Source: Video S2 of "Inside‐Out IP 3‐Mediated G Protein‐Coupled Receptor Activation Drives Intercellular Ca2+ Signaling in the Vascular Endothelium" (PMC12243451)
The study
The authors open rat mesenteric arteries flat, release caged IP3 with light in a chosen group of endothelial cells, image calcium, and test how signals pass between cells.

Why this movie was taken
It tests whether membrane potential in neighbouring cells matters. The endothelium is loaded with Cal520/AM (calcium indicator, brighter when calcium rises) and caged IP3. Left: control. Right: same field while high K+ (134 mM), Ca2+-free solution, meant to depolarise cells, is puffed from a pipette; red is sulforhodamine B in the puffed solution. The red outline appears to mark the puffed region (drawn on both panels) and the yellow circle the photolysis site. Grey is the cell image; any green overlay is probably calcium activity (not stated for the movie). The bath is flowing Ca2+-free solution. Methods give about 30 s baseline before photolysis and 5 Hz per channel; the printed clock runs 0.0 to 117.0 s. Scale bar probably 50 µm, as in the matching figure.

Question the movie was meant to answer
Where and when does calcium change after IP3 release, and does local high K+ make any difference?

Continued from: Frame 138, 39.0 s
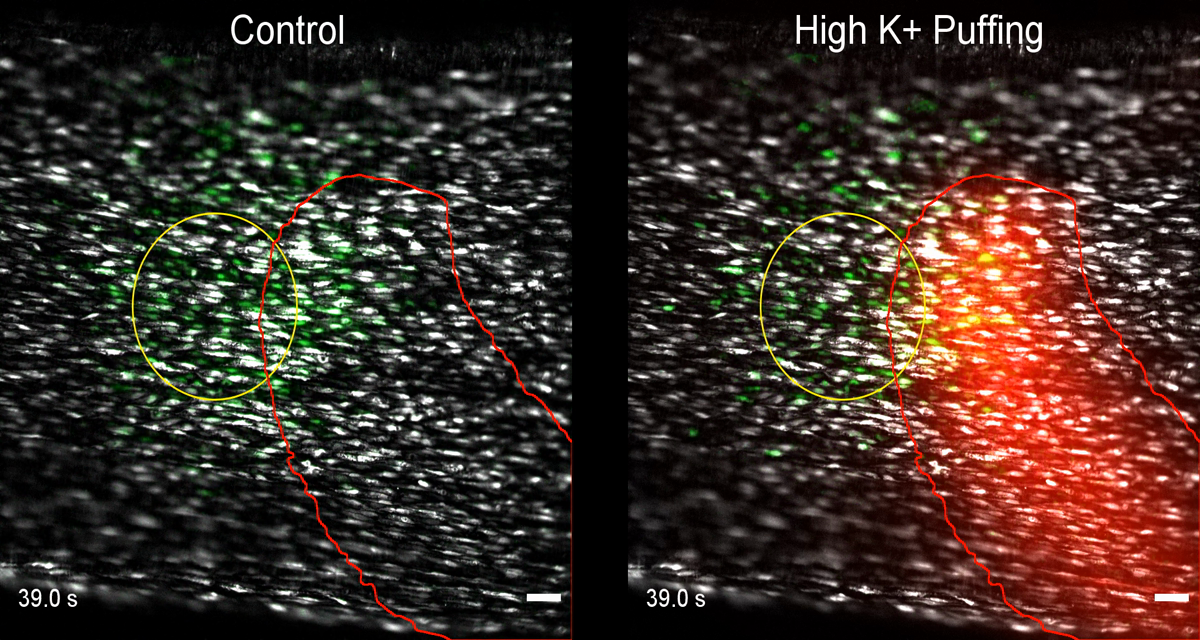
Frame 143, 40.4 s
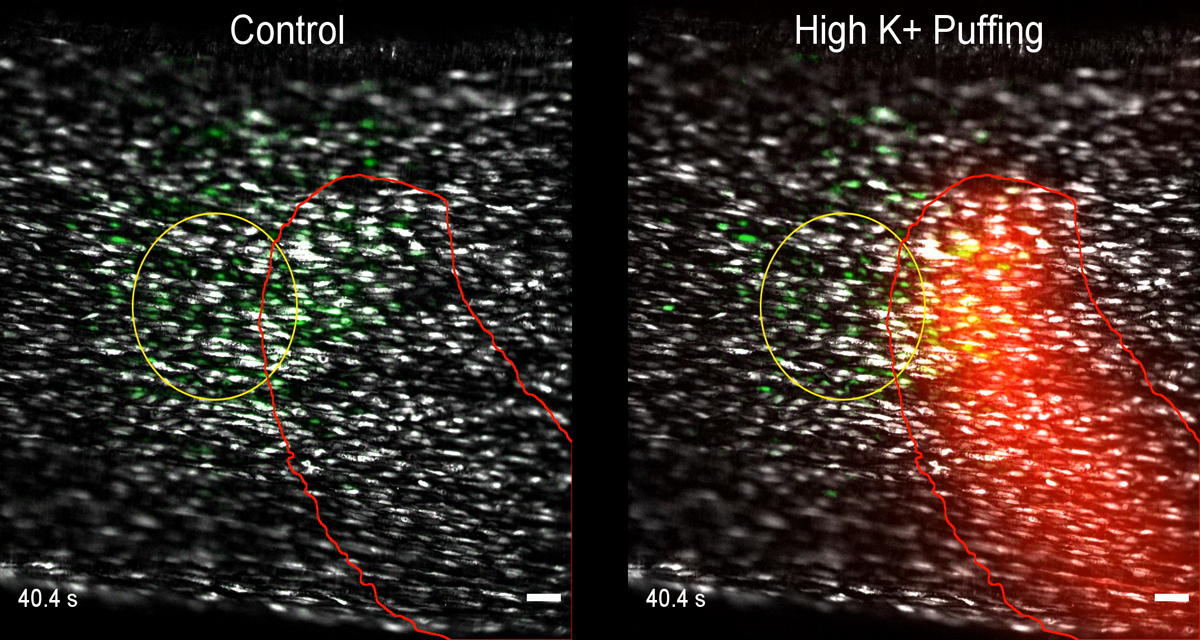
The endothelium is still in slow recovery, with single cells releasing Ca2+ around the fading source about 11 s after uncaging. In control, Cal520 activity dims slightly in the circle and future puff region, while a cell just outside the circle on the unpuffed side, and one toward the out-of-focus edge, become active by 40.4 s. With high K+, the outlying cell active at 39.0 s has faded by about 40.0 s, again showing that these releases are brief.

Two neighbouring cells then light on the unpuffed side, one at 40.0 s and the other by 40.4 s. One appears to be the same cell that responds in control at nearly the same time. In both runs it fired at 29 s, peaked again at about 34 s and now fires a third time, so this is an oscillating cell keeping a similar rhythm on two occasions. Its IP3 sensitivity, store content or receptor density may set that rhythm, though one match could be coincidence.

Some cells under sulforhodamine B remain active beside the circle, so high K+ has not ended release there.

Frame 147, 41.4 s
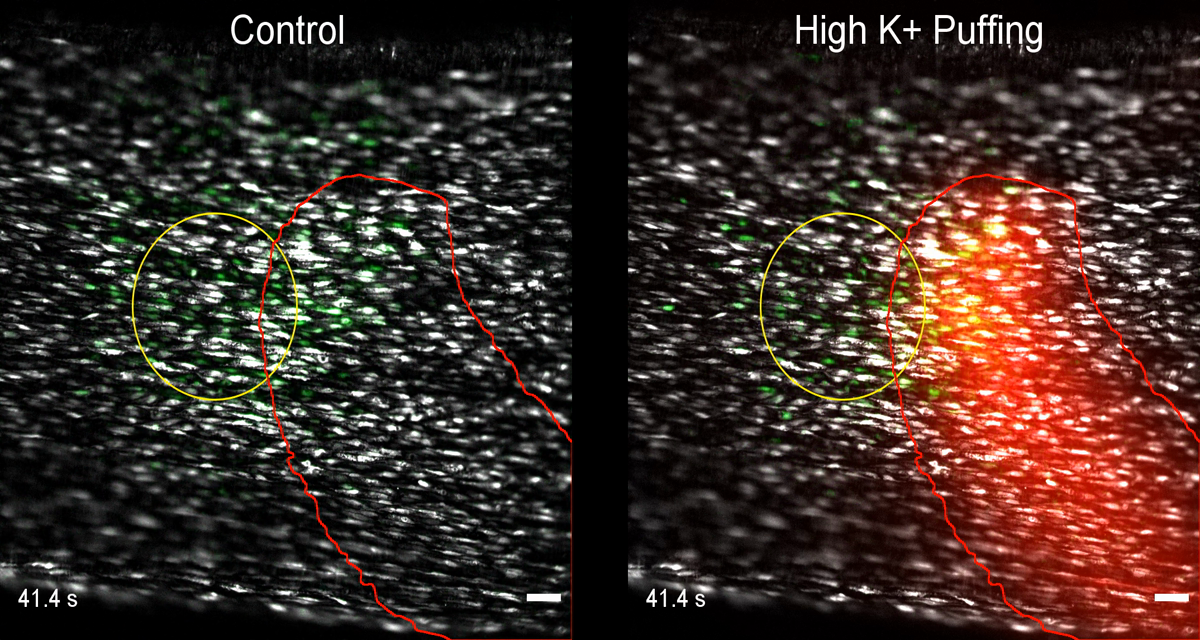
The endothelium keeps clearing Ca2+, and the releasing cells now include one at the puff's margin. In the high K+ run, a cell just inside the outline, beside the circle, shows Cal520 activity by 41.0 s and is weaker by 41.4 s. Another cell just outside the circle, away from the out-of-focus edge, also becomes active. Both had responded earlier, so each is releasing again. A cell exposed to some sulforhodamine B can therefore refill and reopen its stores, although the dye is weak there and its depolarisation is unknown.

The two cells that lit on the unpuffed side by 40.4 s are fading about a second later, as is the matching control cell, which again fits brief store release followed by pumping. The one cell farther out that stays active throughout was already on before uncaging, so it should not count as an IP3 response. Control cells in the circle and future puff region dim only slightly, probably because IP3 lingers there. No front links these events.

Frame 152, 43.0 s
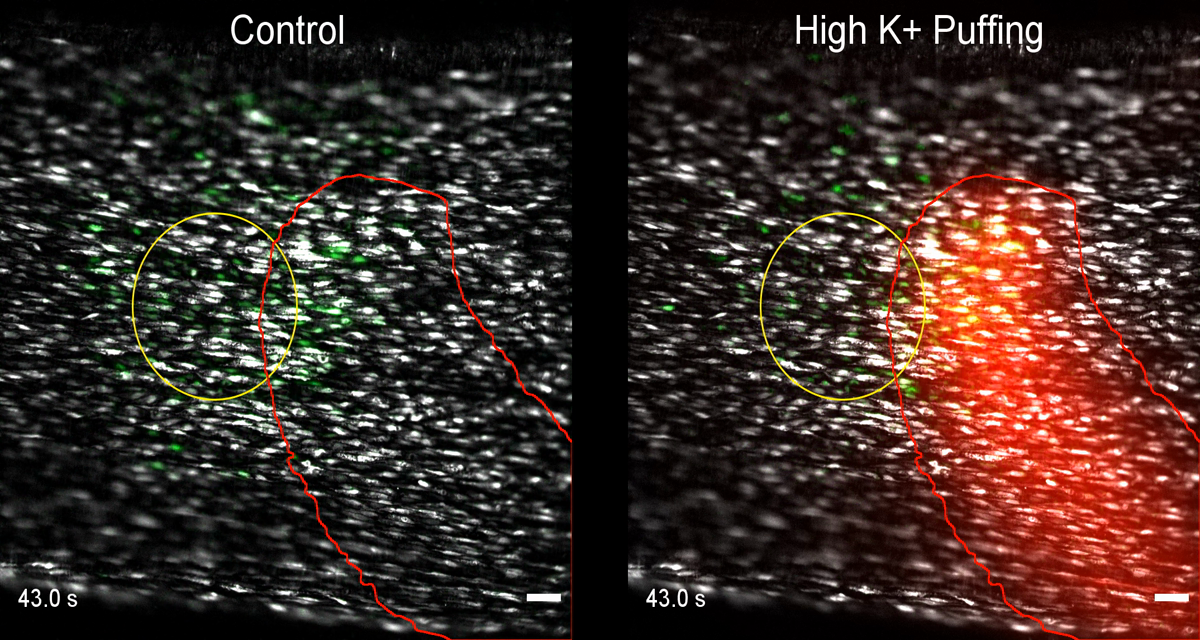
The endothelium's initial response keeps decaying, while cells outside the source go on releasing in small groups as well as singly. In the high K+ run, several cells between the circle and the out-of-focus edge gain Cal520 activity from 42.4 to 43.0 s. They are separated by quiet cells and show no clear outward front. All of the clearest ones had responded at 29 s, so these are repeat releases whose cycles happen to coincide, rather than a new signal arriving from the source.

Control has its own cells releasing again: two or three beyond the circle, away from that edge, are active by 43.0 s, and neighbouring cells in the future puff region brighten after a gap of a few seconds. With high K+, a cell at the puff's margin beside the circle also strengthens by 43.0 s, so weakly puffed cells can still release Ca2+.

The circle dims in both conditions. High K+ made it look emptier earlier, but the unpuffed source cells have now fallen to a similar 11 to 13% of their starting signal in both runs.

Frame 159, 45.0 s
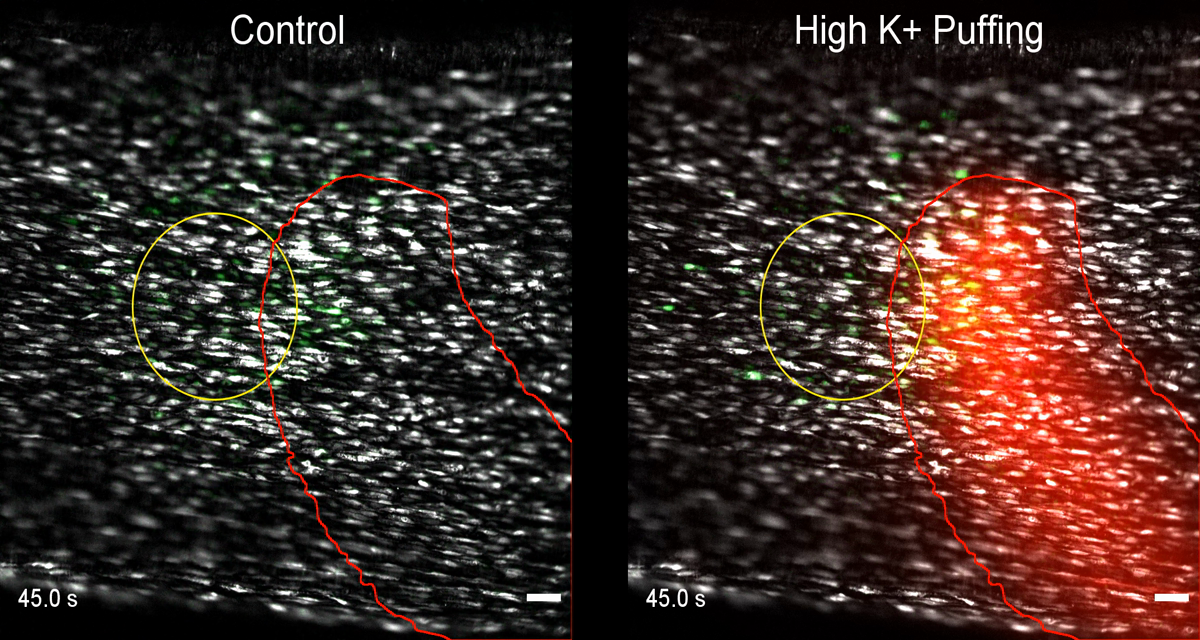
The endothelium loses much of its remaining Ca2+ activity, while a few scattered cells still release. In control, the neighbouring cells in the future puff region that had brightened by 43.0 s fade by about 44.4 s, as do the releasing cells beyond the circle. The group beside the circle, inside that region, decays more slowly, so IP3 probably lingers there or those cells release more than once.

With high K+, the group toward the out-of-focus edge does not carry its activity outward as a wave: the cells nearest the circle fade while a few others brighten, including one at the puff's margin by 44.6 s. That cell had released at about 30 and 36 s, so its cycle is lengthening. Two cells just outside the circle on the unpuffed side also become active again by about 45 s. The earlier margin cell beside the circle has faded after some 3 s, longer than most single releases.

Under sulforhodamine B, activity shrinks toward the circle but persists beside it, somewhat more than in control. High K+ still shows no block.

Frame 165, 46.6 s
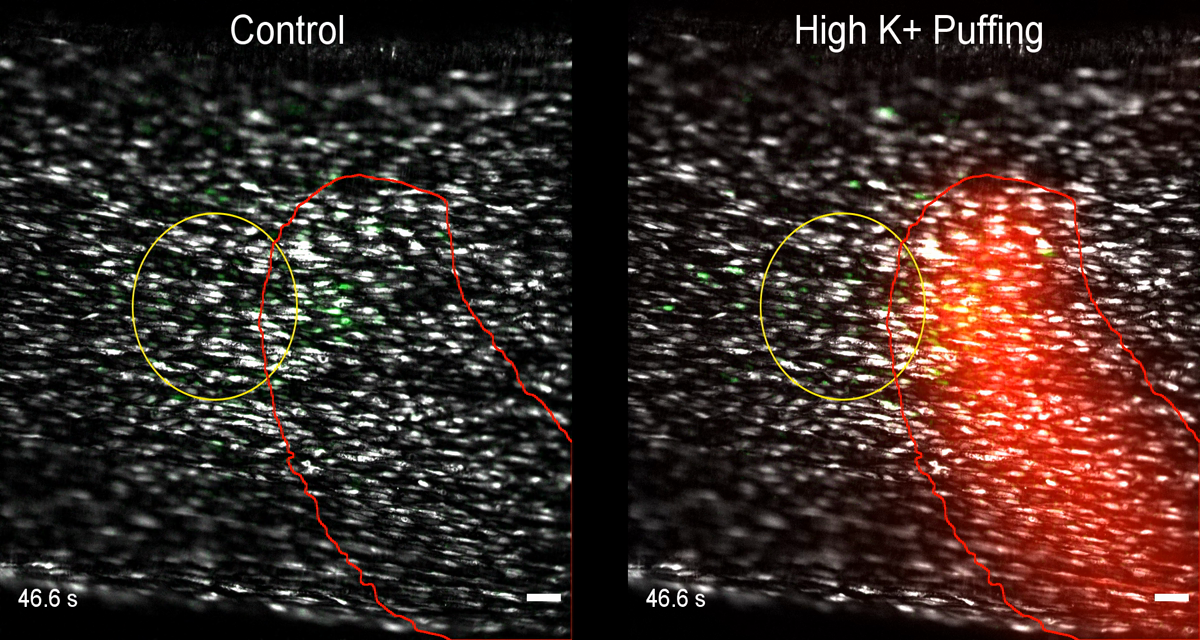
The endothelium keeps recovering, and a cell exposed to high K+ now releases Ca2+ again. In the high K+ run, a cell or tight pair near the far side of the sulforhodamine B patch, well away from the circle, shows Cal520 activity by 46.0 s and keeps it to 46.6 s. It also responded at about 29 and 36 s, and no front reaches it now. This is better evidence than the margin cells that puffed cells can oscillate, refilling and reopening their stores, though voltage is unmeasured.

The margin cell on the outline, active by 44.6 s with high K+, fades by 46.6 s. Apparently the same cell lights in control at about 45.0 s and fades a second or two later. Its previous release, however, came about 2 s apart in the two runs, so this match says little about timing fixed by the cell. What recurs is which cells oscillate, and that appears to survive the puff.

Beside the circle, two control cells in the future puff region are bright as neighbours dim. Under sulforhodamine B, the matching patch fades but persists. On the unpuffed side, one cell fades and others light.

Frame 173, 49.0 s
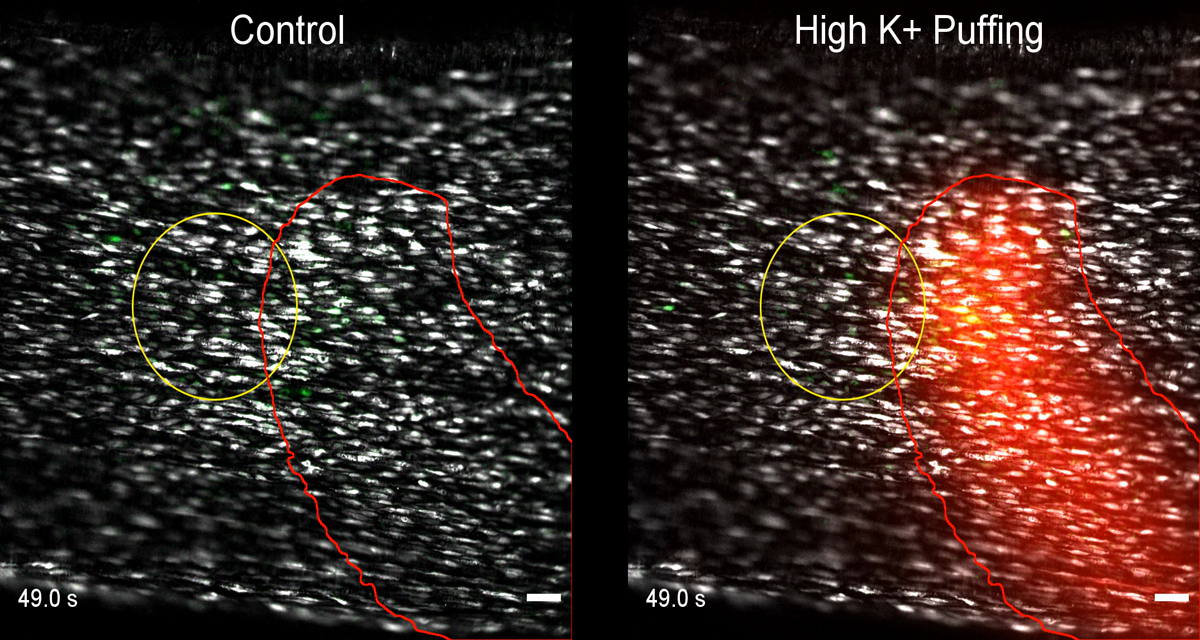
The endothelium continues a long, low tail of store release, carried by cells that take turns releasing again as others clear their Ca2+. In control, the two cells that were bright beside the circle dim by 49.0 s. A cell just beyond the future puff region, toward the out-of-focus edge, lights by 47.0 s for the fourth time and has largely faded by 48.6 s. Three separate cells around the circle are then active at 49.0 s, on different sides and without a front; all three had released before.

With high K+, the puffed cell far from the circle fades, and another near it, not clearly active earlier, shows activity by 49.0 s. A further cell well inside the sulforhodamine B patch releases again around 47 to 49 s, though dye overlap makes it faint. This adds to the evidence that puffed cells can still release stored Ca2+. Two unpuffed cells toward the out-of-focus edge also repeat by 48.6 s.

Apparently one cell near that edge is active at 46.6 s with high K+ but at 49.0 s in control, so my suggestion that cells keep their own late timing looks weaker. Repeats a few seconds apart will also produce matches by chance.

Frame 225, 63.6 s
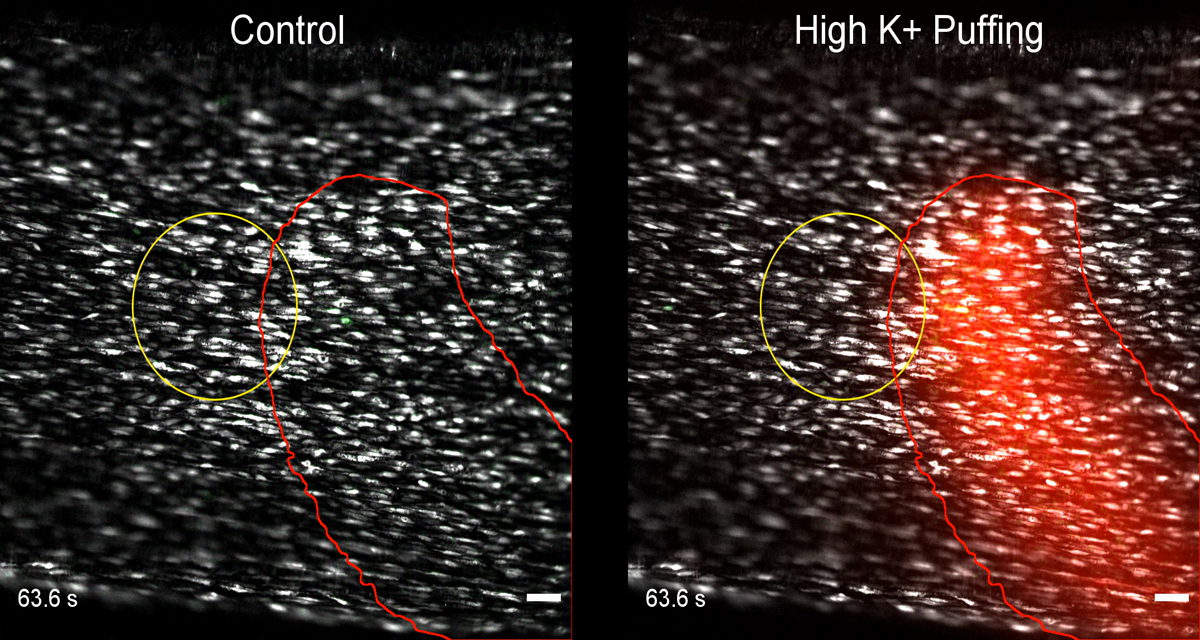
The endothelium has nearly finished recovering: by about 56 to 59 s, some 27 to 30 s after uncaging, most Cal520 activity is gone in both conditions. IP3 has probably been broken down below the level that opens most store channels, leaving pumps to restore resting Ca2+. The remaining activity is cells releasing again at lengthening intervals, and it spreads no wave.

In control, a pair of cells in the future puff region lights by 51.4 s and is dim by 53.6 s. Another cell beside the circle is active at 49.0 and 53.6 s, looks quiet by 59.0 s, then lights again at 63.6 s. A cell on the unpuffed side that fired at about 40 and 49 s fires once more at 58 s, roughly every 9 s. Such spacing fits falling IP3, with stores and receptors needing longer to reach threshold.

With high K+, the patch under sulforhodamine B fades more slowly than in control. A cell beside the circle there releases at about 49, 55 and 61 s, so puffed cells keep oscillating. The unpuffed spot is the one seen before uncaging. It stays on through the response and fades from about 54 s, so it should not count as an IP3 response.

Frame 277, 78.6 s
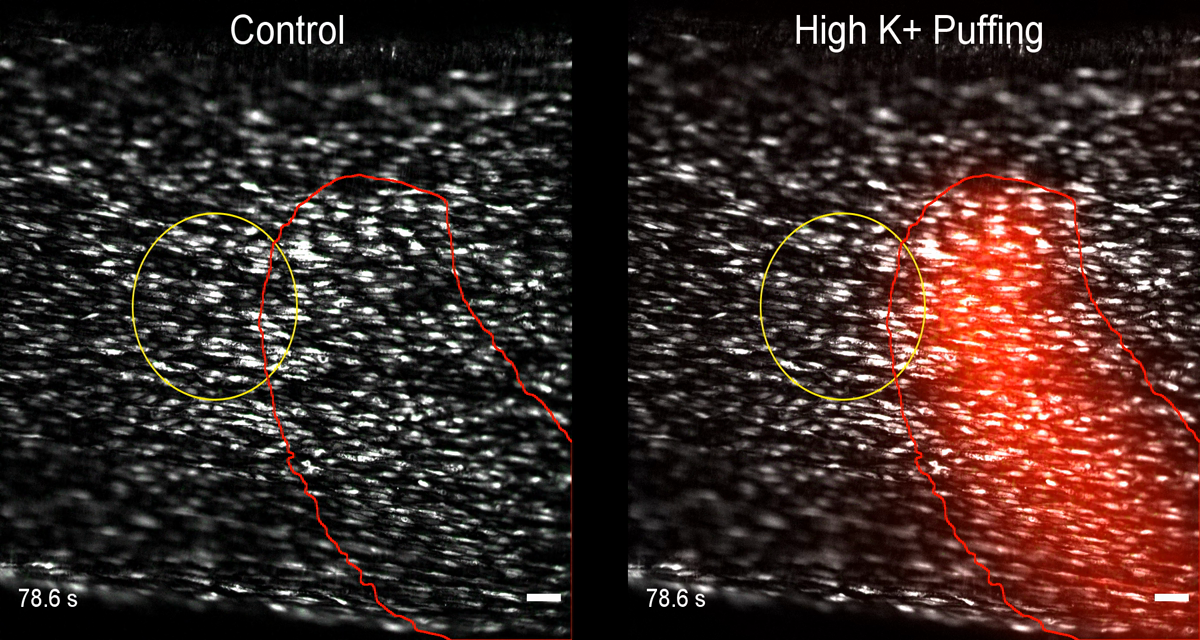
The endothelium is now essentially back at rest in both conditions, 35 to 50 s after uncaging, so IP3 has probably fallen too low to sustain release in most cells. The control cell that lit again at 63.6 s is quiet by 66.4 s, another brief release. Under sulforhodamine B, the cell beside the circle fades at about 64 s but is not finished: it releases again at about 67 and 72 s, each time for 1 to 2 s. A puffed cell can therefore refill and reopen its stores more than 40 s after uncaging, while its neighbours are quiet.

Control also keeps an oscillating cell. The one just outside the circle on the unpuffed side fires weakly at about 66 s and again at 76 s, continuing its 9 to 10 s rhythm, and is quiet at 78.6 s. Long-lived oscillation is therefore not special to high K+.

The unpuffed spot in the high K+ run is now only a faint remnant near the overlay's limit, with no clear new release. Faint overlay along many control cell edges suggests a slight shift, not renewed signalling.

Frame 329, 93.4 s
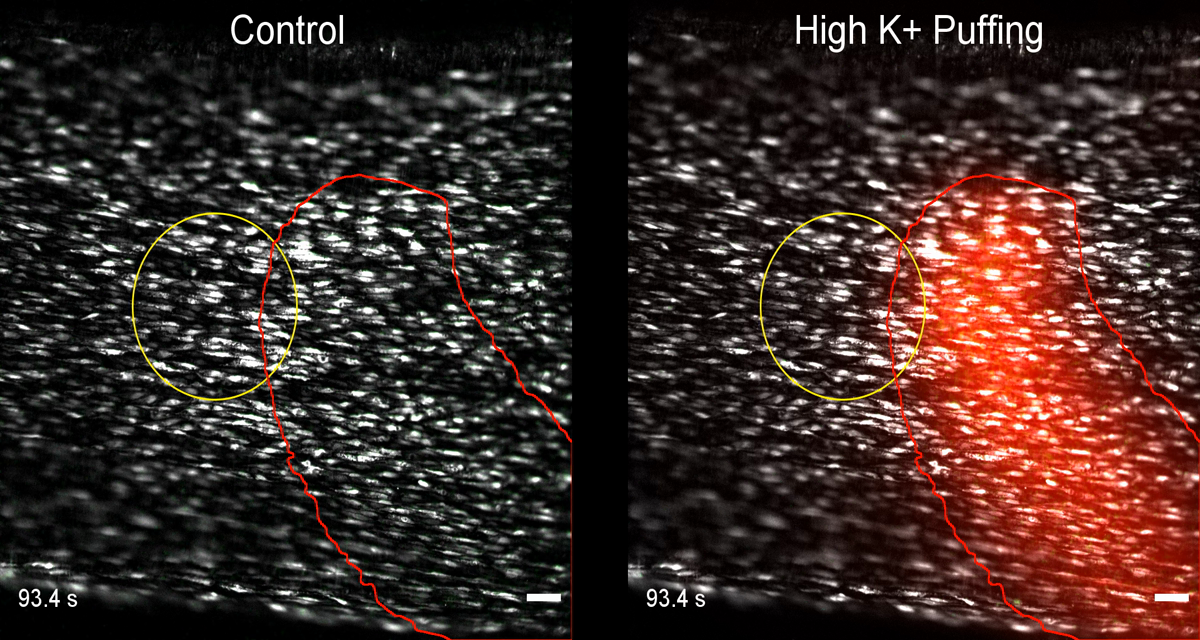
The endothelium stays at rest almost everywhere, now about 50 to 64 s after uncaging, but one cell under sulforhodamine B beside the circle still oscillates. It releases at about 79 s and again at about 88 s, with no neighbour joining, so it has been repeating at intervals of 5 to 9 s since about 49 s. IP3 in this cell may still be slightly raised, or its receptors may be unusually sensitive. Each rise returns to baseline within 1 to 2 s, so this puffed cell can still clear Ca2+ and refill its stores without Ca2+ outside.

The circled cells and the rest of the sheet are quiet. That does not show that their stores are full: any Ca2+ pumped out of the cells cannot be replaced, so partly emptied stores could also keep them silent. One small spot near the vessel's edge, far from the circle and just inside the outline, flickers from about 90 s and is visible at 93.4 s, too isolated to count as a response.

In control, the faint overlay along cell edges strengthens gradually, mainly on the side away from the circle. That fits slow tissue movement better than Ca2+ release, which should fill whole cells.

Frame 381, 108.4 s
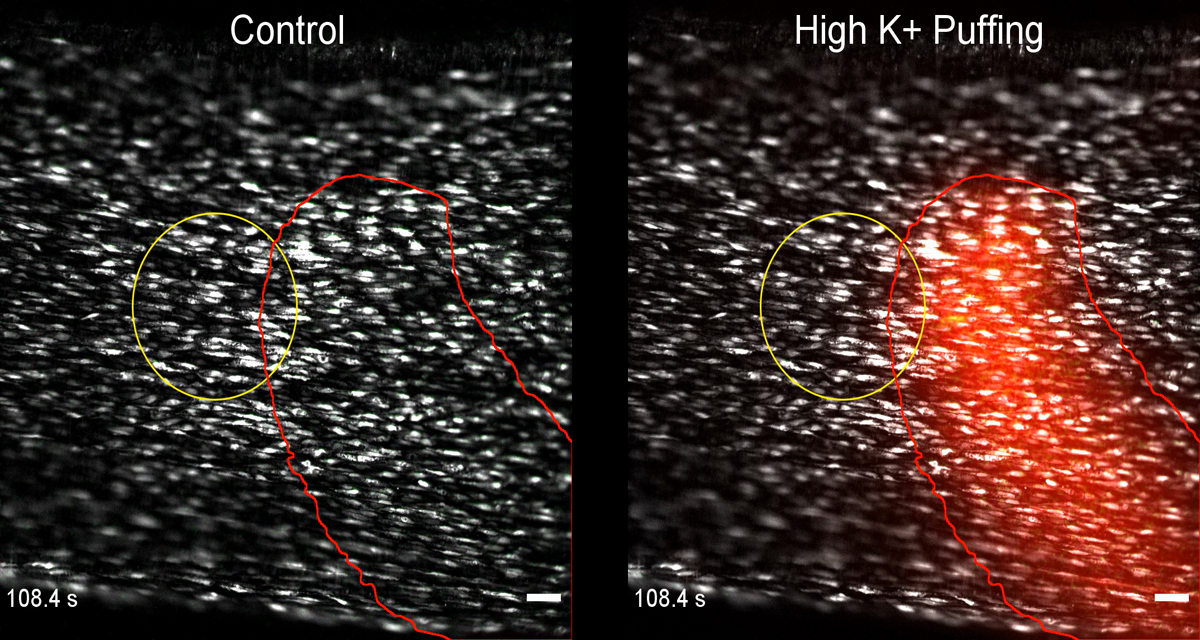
The endothelium stays at rest almost everywhere, but activity beside the circle under sulforhodamine B passes from one cell to another. The oscillating cell releases again at about 103.3 to 104.5 s. A second cell about 20 µm away, quiet at 105.6 s, then begins to rise at about 106 s and is strongly active by 107.5 s, some 77 s after uncaging. With almost no Ca2+ outside, the signal probably comes from stores, which would mean that these puffed cells still hold releasable Ca2+. The short gap suggests that a messenger, or IP3 or Ca2+ through a gap junction, could have passed between them, but the earlier releases recruited no one, so chance is as likely.

The second cell lies where the control run showed its faint spot before uncaging, so it may be a cell prone to spontaneous activity. The matching control cells are now quiet, but two cells do not show that high K+ promotes release. The circled cells stay silent in both conditions, and the small spot near the vessel's edge is no longer evident. In control, the faint edge overlay persists without any cell filling in, still suggesting slight tissue movement.

